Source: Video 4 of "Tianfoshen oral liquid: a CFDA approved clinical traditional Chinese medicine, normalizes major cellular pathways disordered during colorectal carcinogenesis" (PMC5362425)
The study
The authors test TFS, a Chinese medicine made from eight medicinal herbs, on human colorectal cancer cell lines and on a colon epithelial line, NCM460. They also use mouse xenografts and target prediction.

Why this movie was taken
It is one of ten representative movies pairing cultures without TFS and with TFS (2.63 mg/ml for the cancer lines, 10.5 mg/ml for NCM460) for DLD-1, HT-29, LS174T, NCM460 and SW480. The file carries no caption or treatment label. HT-29 with 2.63 mg/ml TFS is the best guess, but both the line and the treatment are uncertain. Cells in a 96-well plate were imaged in an IncuCyte ZOOM by phase contrast, with no fluorescent marker; grey levels show cell outlines only. Single panel, field 2.40 x 1.80 mm, scale bar 500 µm. Scans were hourly; the printed clock runs from day 0, 0:00 to day 2, 0:00.

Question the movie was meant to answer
How do the area covered by cells, their shape and their grouping compare over 48 h in this culture?

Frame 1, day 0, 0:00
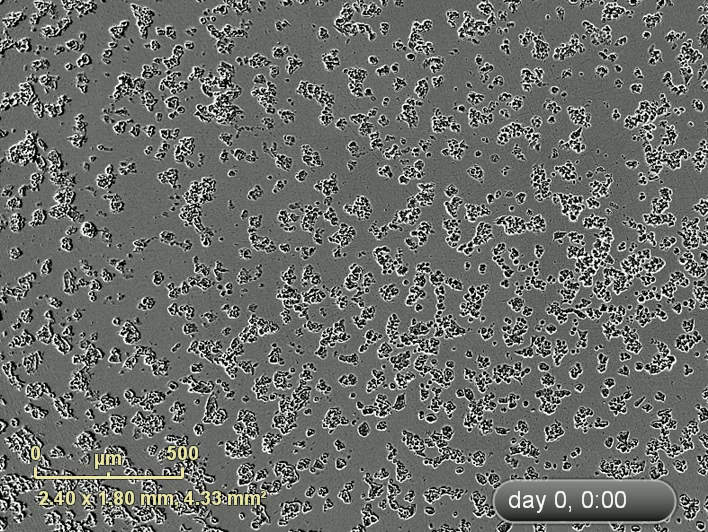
The cells are human colon carcinoma cells, and the line is more likely LS174T than HT-29: they share their lumpy, irregular clumps with an untreated culture from the same study that sits beside this one in the series, whereas the pair that looks like HT-29 has rounder, smoother clumps and more lone round cells. No label confirms the line or the TFS treatment. LS174T and HT-29 both carry E-cadherin around their membranes (PMC5370031), so cells of either line can hold one another by cadherin junctions while gripping the plastic through integrins. The experiment asks whether this culture fills the open substrate over 48 h or is held back. A herbal mixture could slow division, weaken adhesion or kill cells, and phase contrast, which shows only outlines, cannot by itself separate these.

At the start, the cells are already grouped but poorly spread. Most sit in small, lumpy clumps from a few cells to roughly 100 µm across, with lone round cells between them and wide stretches of bare plastic. The bright, scalloped edges suggest thick, rounded cells rather than flat sheets, and only a few cells are elongated. The untreated companion begins in the same thick, rounded clumps, so this shape probably reflects the line and recent seeding rather than treatment. Scattered specks may be cell fragments or particles from the medium. Local density is uneven, so growth must be judged against each region's own starting cover.

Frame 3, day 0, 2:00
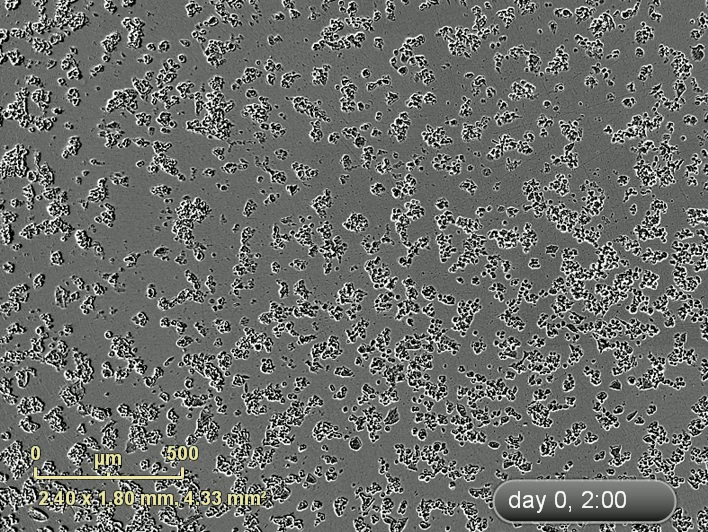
The cells are still in an attachment and sorting phase, with no clear gain in covered area over two hours. Most clumps can still be recognised by their neighbours and remain thick and lumpy, with bright-edged, rounded cells and no flat sheet forming between them. The shared displacement of the whole field is stage repositioning, not migration.

Locally, cells do rearrange. In the sparser lower-left region, a compact clump and the group beside it extend toward each other and become nearly continuous, while other clumps change outline as cells at their margins shift. Weakly anchored cells probably probe with short protrusions, and new E-cadherin contacts would then hold neighbours together, but the junctions themselves are not visible.

Two hours is far shorter than a typical cell cycle in these lines, so the flat coverage says little about proliferation. The persistent rounding fits slow spreading after seeding, or weakened adhesion under treatment. There is no obvious mass detachment, which argues against rapid, widespread cell loss so far.

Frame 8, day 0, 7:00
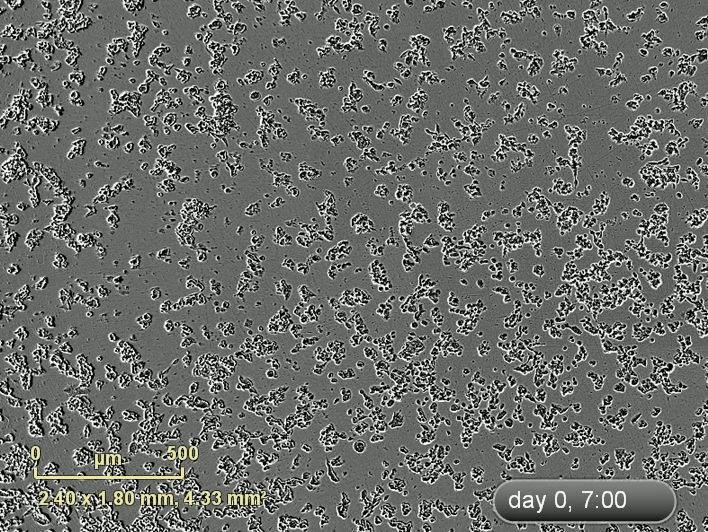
The cells are now reshaping their groups rather than filling the dish. Over five hours the clumps join, stretch and separate locally, yet wide bare plastic remains and covered area shows no clear gain. In the dense region on the right, cells stay linked in irregular strands around open gaps, and the connections between neighbouring groups shift from hour to hour. Near the left edge, separate clumps come to lie in a more continuous arc.

More cells at clump margins look elongated or drawn into thin extensions, so some have enough grip to pull on the substrate and on each other. Actomyosin tension along cell-cell contacts probably gathers cells into strands while integrin adhesions hold their ends, though neither is visible here.

Most cells stay rounded and thick-edged, but so do those of the untreated companion culture at this hour, so shape alone does not mark impaired adhesion. Cover is the first point of difference: the companion has already gained about a tenth by 7:00, mostly too early for new cells and so probably by spreading, while this culture has gained none. Without wholesale detachment, widespread cell loss remains unsupported, and seven hours is too short to judge proliferation.

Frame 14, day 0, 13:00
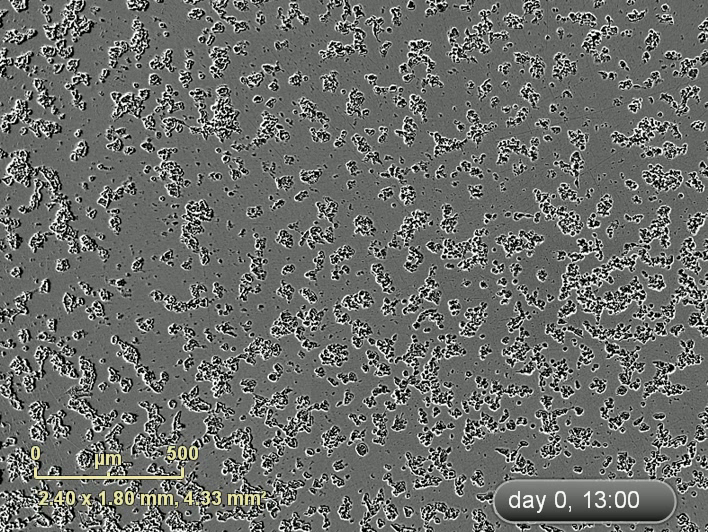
The cells are now consolidating their groups, pulling together more than they spread over the plastic. In the dense region on the right, a loose mesh draws into thicker cords with clearer gaps. Just below it, separate small groups join into a nearly continuous strand by about 10:00-11:00, and this largely persists to 13:00, so some contacts are now outlasting the earlier hour-to-hour shifts. Elsewhere clumps mostly keep their places, each hour changing them less than the one before, and covered area dips slightly as the groups tighten.

This is what cohesion winning over substrate grip would produce: cadherin contacts and cortical actomyosin probably shorten the free edges of each group, while a few elongated marginal cells still tether to the plastic.

The cells remain rounded and thick-edged after 13 hours, but so does the untreated companion culture, so this shape belongs partly to the line. What separates the two is cover: the companion has gained roughly a sixth by now, while this culture has gained none. That makes restrained spreading or growth under treatment plausible, although one companion well is a thin control and division cannot be read from outlines. Fine specks on the bare plastic have become nearly twice as dense since the start, and may be cell fragments or settling particles. Mass detachment is still absent.

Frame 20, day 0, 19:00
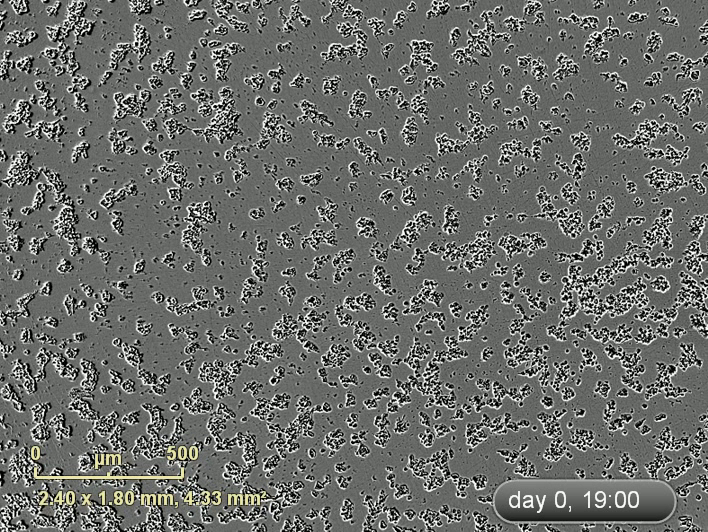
The cells continue to tighten their existing groups rather than spread. Near the left edge, the arc of cells holds together, while its inner side branch shortens and the cell at its upper end rounds up but stays beside the arc. Nearby, a tiny star-shaped group draws in its points and becomes a compact round body by about 16:00. The dense region on the right keeps its thick cords, so contacts there are holding.

Retracting points and shortened strands suggest that marginal cells are losing their grip while tension, probably cortical actomyosin acting through cell-cell contacts, pulls them inward.

The untreated companion culture covers about a quarter more plastic by 19 hours than at its start, so cells of this kind can widen their groups in this time. Here covered area shows no gain, which fits restrained growth or spreading, but compaction could hide new cells within thicker clumps. The groups also change less from hour to hour than they did in the first half-day, so the cells are slowing. Specks on the open plastic continue to increase, and there is still no mass detachment.

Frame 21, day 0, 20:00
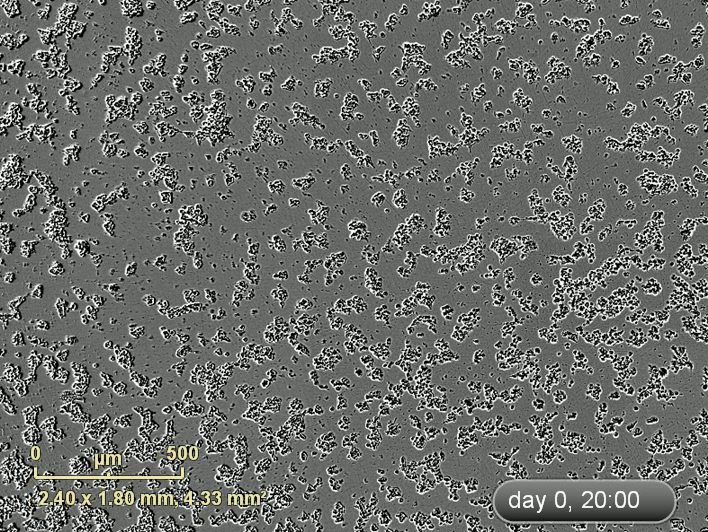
The cells hold their arrangement over this hour, with no clear change in covered area or grouping. In the sparser lower-left region, clumps, curved strands and even narrow bridges between neighbouring groups keep nearly the same outlines. The common displacement of the field is again stage repositioning, not migration.

Stable bridges suggest that cell-cell adhesion and the remaining grip on the plastic are roughly balancing contractile tension, so compaction is slow and intermittent rather than a continuing collapse. Marginal cells send out no broad, flat edges, so spreading is still weak. One hour is too short to test proliferation, and the persistence of the clumps gives no sign of sudden detachment. Slowed or dying cells inside the clumps would not be distinguishable by outline alone.

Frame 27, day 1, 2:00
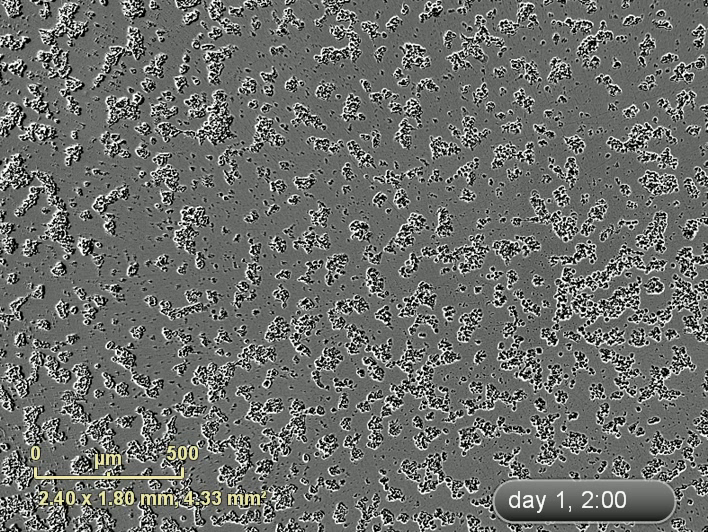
The cells continue to tighten into rounder groups, slowly and locally, while the overall pattern holds. In the dense region on the right, the thick cords keep their positions and the gaps between them stay open, so cell-cell contacts there have now lasted many hours. The changes are at the margins. Near the upper centre, a blocky clump with projecting legs draws them in and becomes more rounded, and a small pointed group below the dense region becomes lumpier and loses its tapered ends.

Losing these extensions probably means that marginal adhesions release while cortical tension and cadherin contacts pull the cells inward. The near balance of the previous hour was therefore only a pause in places.

Covered area shows no clear gain by 26 hours, while the untreated companion culture covers about a third more plastic than at its start. This strengthens the case for restrained growth or spreading, although stacking, or division balanced by death, could also keep cover flat. The bare plastic is meanwhile collecting fine specks, now about three times as dense as at 0:00 and clearly more numerous than six hours ago. They could be fragments shed by dying cells or material settling from the medium. Mass detachment of whole clumps is still absent.

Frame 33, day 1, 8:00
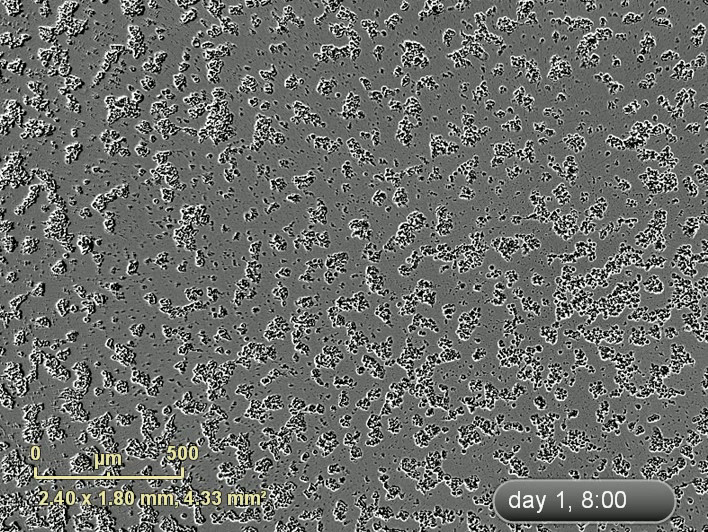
The cells have largely stopped rearranging, the end of a slowdown that ran through the first day. In the sparser lower-left region, clumps, curved strands and narrow bridges keep nearly the same outlines for six hours, and the dense region on the right keeps its cords and open gaps. Only a few groups still shift, such as a star-shaped clump near the centre that draws in its arms. No flat margins spread from the clumps, and covered area shows no clear gain by 32 hours, whereas the untreated companion culture has gained over a third and its clumps keep changing and merging.

This stillness suggests low motility as well as restrained growth. Cell-cell adhesion and residual grip may be balancing contractile tension. Equally, the cells may have become too inactive to generate much force, through stress, arrest or death in place, since dying cells can stay stuck to their neighbours and to the plastic. The absence of mass detachment therefore does not show that the cells are viable.

The specks between the clumps keep multiplying as the clumps fall still. Shedding of fragments by dying cells would link the two, but settling particles would look the same, and a death marker would be needed to tell.

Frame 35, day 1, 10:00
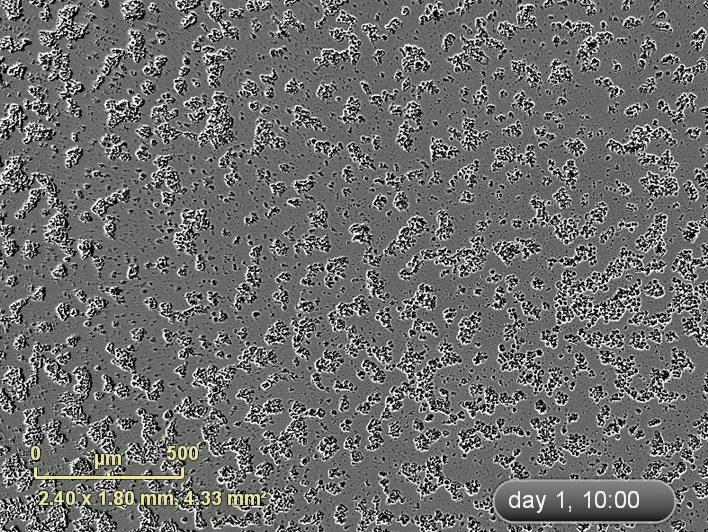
The clumps stay nearly motionless over these two hours, extending the standstill to 34 hours, while the open plastic between them goes on filling with specks. In the dense region on the right, the thick cords, the gaps between them and the curved strand below keep their outlines. Even small isolated groups remain in place relative to their neighbours, and no flat margins emerge.

Staying in place does not show that the cells grip the plastic or are healthy, because the IncuCyte moves its optics rather than the plate and settled, unattached cells could also lie still. The clumps still look like packed, rounded beads, which is also how untreated cells of this kind look when they begin, so the shape says less than the lack of widening.

The specks are now four or more times as dense as at the start and continue to rise within these two hours, although no clump visibly comes apart to supply them. They may be fragments shed from cell surfaces, or particles from the medium. Two hours cannot test division, but the continued stillness adds modest support for low motility. Arrest, stress and death in place remain indistinguishable by outline.

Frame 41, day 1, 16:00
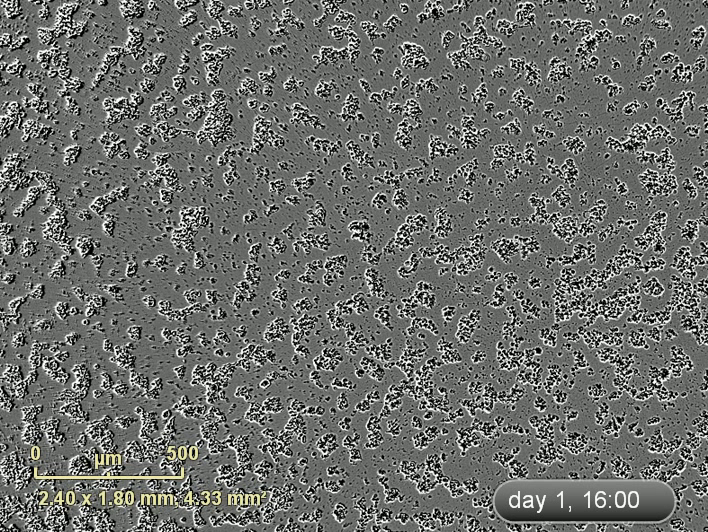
The cells remain at a standstill through 40 hours. In the sparser lower-left region, the curved strands, narrow bridges and even small isolated clumps keep the same outlines and spacing for six more hours. In the dense region on the right, the cords neither tighten further nor close their gaps. The one clear change is on the plastic between them, where dark specks become denser again, some five times the starting density, and crowd up to the clump margins.

Living epithelial groups rarely hold this still, because actin turnover keeps their margins ruffling and division displaces neighbours. The untreated companion culture shows it: its groups are still changing and now cover about half as much plastic again as at their start. The lack of even small, lasting edge changes here suggests that cytoskeletal activity has largely stopped, so the shapes are probably left over from the first day's contraction rather than held by balanced forces. This favours severe stress or death in place over simple cell-cycle arrest, since arrested cells usually stay motile and often spread. Specks that multiply while clumps stand still would fit cells shedding fragments, but outlines cannot confirm it, and some specks also gather in the companion.

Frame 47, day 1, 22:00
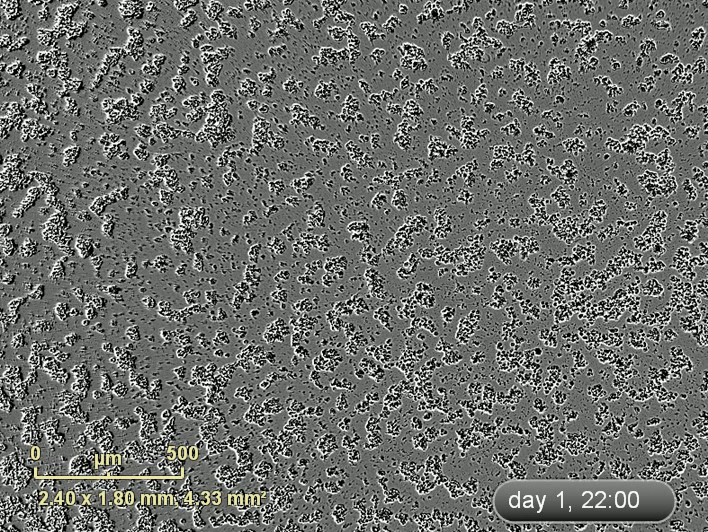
The cells remain at a standstill through 46 hours. In the sparser lower-left region, the curved strands, the narrow bridges and even the smallest isolated clumps keep their shapes and spacing across the six hours, and the cords in the dense region on the right stay in place. The clumps themselves show no clear widening, while the untreated companion culture has gained about half its starting cover, so net expansion has failed here, whether through arrest, loss of motility or death.

The specks have thickened so much that they now pepper nearly all the open plastic and blur the clump margins, and they must not be counted as new cell cover. Dying cells often bleb and fragment, so the specks may be what a slow breakdown leaves behind, even though the main bodies of the clumps keep their rounded, high-contrast texture and none falls apart as a whole. Settling material is the alternative. Specks are several times sparser in the culture that best fits the epithelial line NCM460 under four times as much TFS, which argues against simple precipitation of the mixture, though that culture's identity is also inferred. Deeply inhibited but intact cells remain possible, so the lean toward severe stress or death stays provisional.

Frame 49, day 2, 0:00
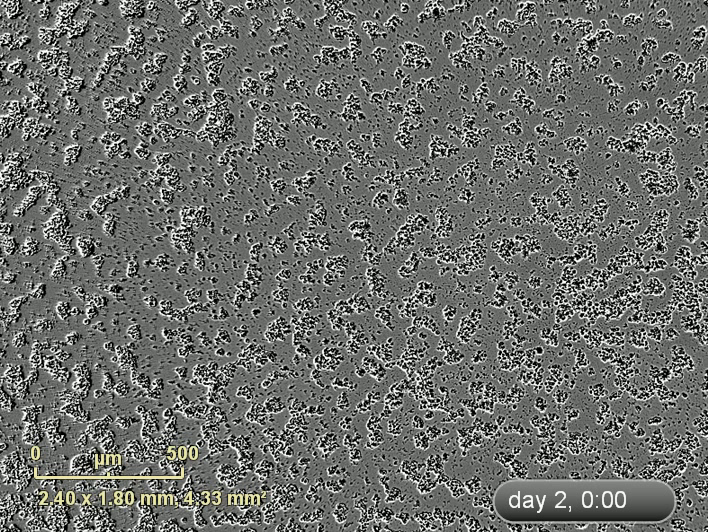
The cells end the movie at a standstill. Over these last two hours the curved strands, narrow bridges and small isolated clumps of the sparser lower-left region keep their shapes and spacing, as do the cords in the dense region on the right. Specks now cover the plastic between them at their greatest density, more than five times that at the start.

Over 48 hours, then, the clumps show no clear gain in area, and their grouping changes mainly during the first day, when they join, tighten and lose their extensions. The untreated companion culture began with the same rounded clumps but widened and merged them into broad, irregular sheets, covering about half as much plastic again. The early reshaping here shows that at least some cells could still generate force, and the steady slowing through the first day suggests that motility was lost progressively. Failing adhesion and energy supply, or death in place with shedding of fragments, could produce this sequence, as could deep inhibition of intact cells.

The pattern fits a strongly inhibited culture, as expected if TFS was present. Outlines cannot establish viability, the source of the specks or the mechanism, and neither label is confirmed.

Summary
Colon carcinoma cells grip plastic through integrins and each other through cadherins, then spread and divide into widening groups. This culture is probably LS174T with TFS rather than HT-29: it matches, in clump shape, an untreated companion culture in the same series, but no label confirms it. Both begin as small, rounded, lumpy clumps (0:00). Here the cells rearranged without gaining ground: by 13:00 groups had joined into cords and strands, and by day 1, 2:00 many had drawn in their extensions. Cell-cell cohesion and actomyosin tension probably outweighed substrate grip. Rearrangement slowed steadily from the first hours, was already slight by about 17:00-20:00, and had nearly ended by day 1, 8:00; the cords, strands and gaps then held to day 2, 0:00.

While the clumps fell still, fine specks multiplied on the open plastic. They were about twice as dense by 13:00, three times by day 1, 2:00 and more than five times at the end, and crowded against clump margins. Fragmentation of dying cells could explain this; settling material is an alternative. The order, early contraction, then lost motility with growing debris, suggests progressive inhibition or death.

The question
Cell-covered area shows no clear gain: it dipped slightly by 13:00-19:00 as groups tightened and was back near its starting value by day 1, 8:00. Later, specks inflate any measure of cover, but the clump outlines stay put. The untreated companion gained about a quarter by 19:00 and about half by day 2, 0:00. Shape discriminates less: both cultures start thick and rounded, but only the companion goes on to form broad, irregular sheets, while here the few elongated cells and pointed margins mostly disappear by day 1, 2:00. Grouping shifts from scattered clumps to tighter clumps and cords, mainly on day 0, then freezes, whereas companion groups keep merging. This fits a strongly inhibited, probably treated culture, but line, treatment and viability are unconfirmed, and the comparison rests on one companion well.

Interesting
1. Fine specks accumulate between clumps throughout, most heavily on day 1. They also collect in the untreated companion, but end about three times denser here. The likely NCM460 culture with four times the TFS dose has far fewer, which weakens simple herbal precipitation. They do not concentrate beside the clumps, so shedding from clump edges is not shown either. I am confident of the increase, unsure of its source. Image TFS in cell-free wells, and add caspase-3/7 and membrane-integrity dyes to cultures.

2. Motility fades over roughly a day rather than failing at once. Cells may exhaust energy or die after a delay. The companion slows too as its groups enlarge, but less. I am fairly confident of the timing, not the cause. Measure ATP and a death dye hourly, and wash out TFS at 12, 24 and 36 h to see whether movement returns.

3. Groups tighten and cling together while cover fails to grow. Substrate adhesion may be impaired more than cell-cell adhesion, though dead cells can also stay stuck together, and rounded clumps are normal for these cells early on. I am moderately confident of the pattern, weakly of this reading. Stain E-cadherin, paxillin and F-actin through day 0, test collagen-coated wells and a myosin inhibitor, and treat groups that have already spread.

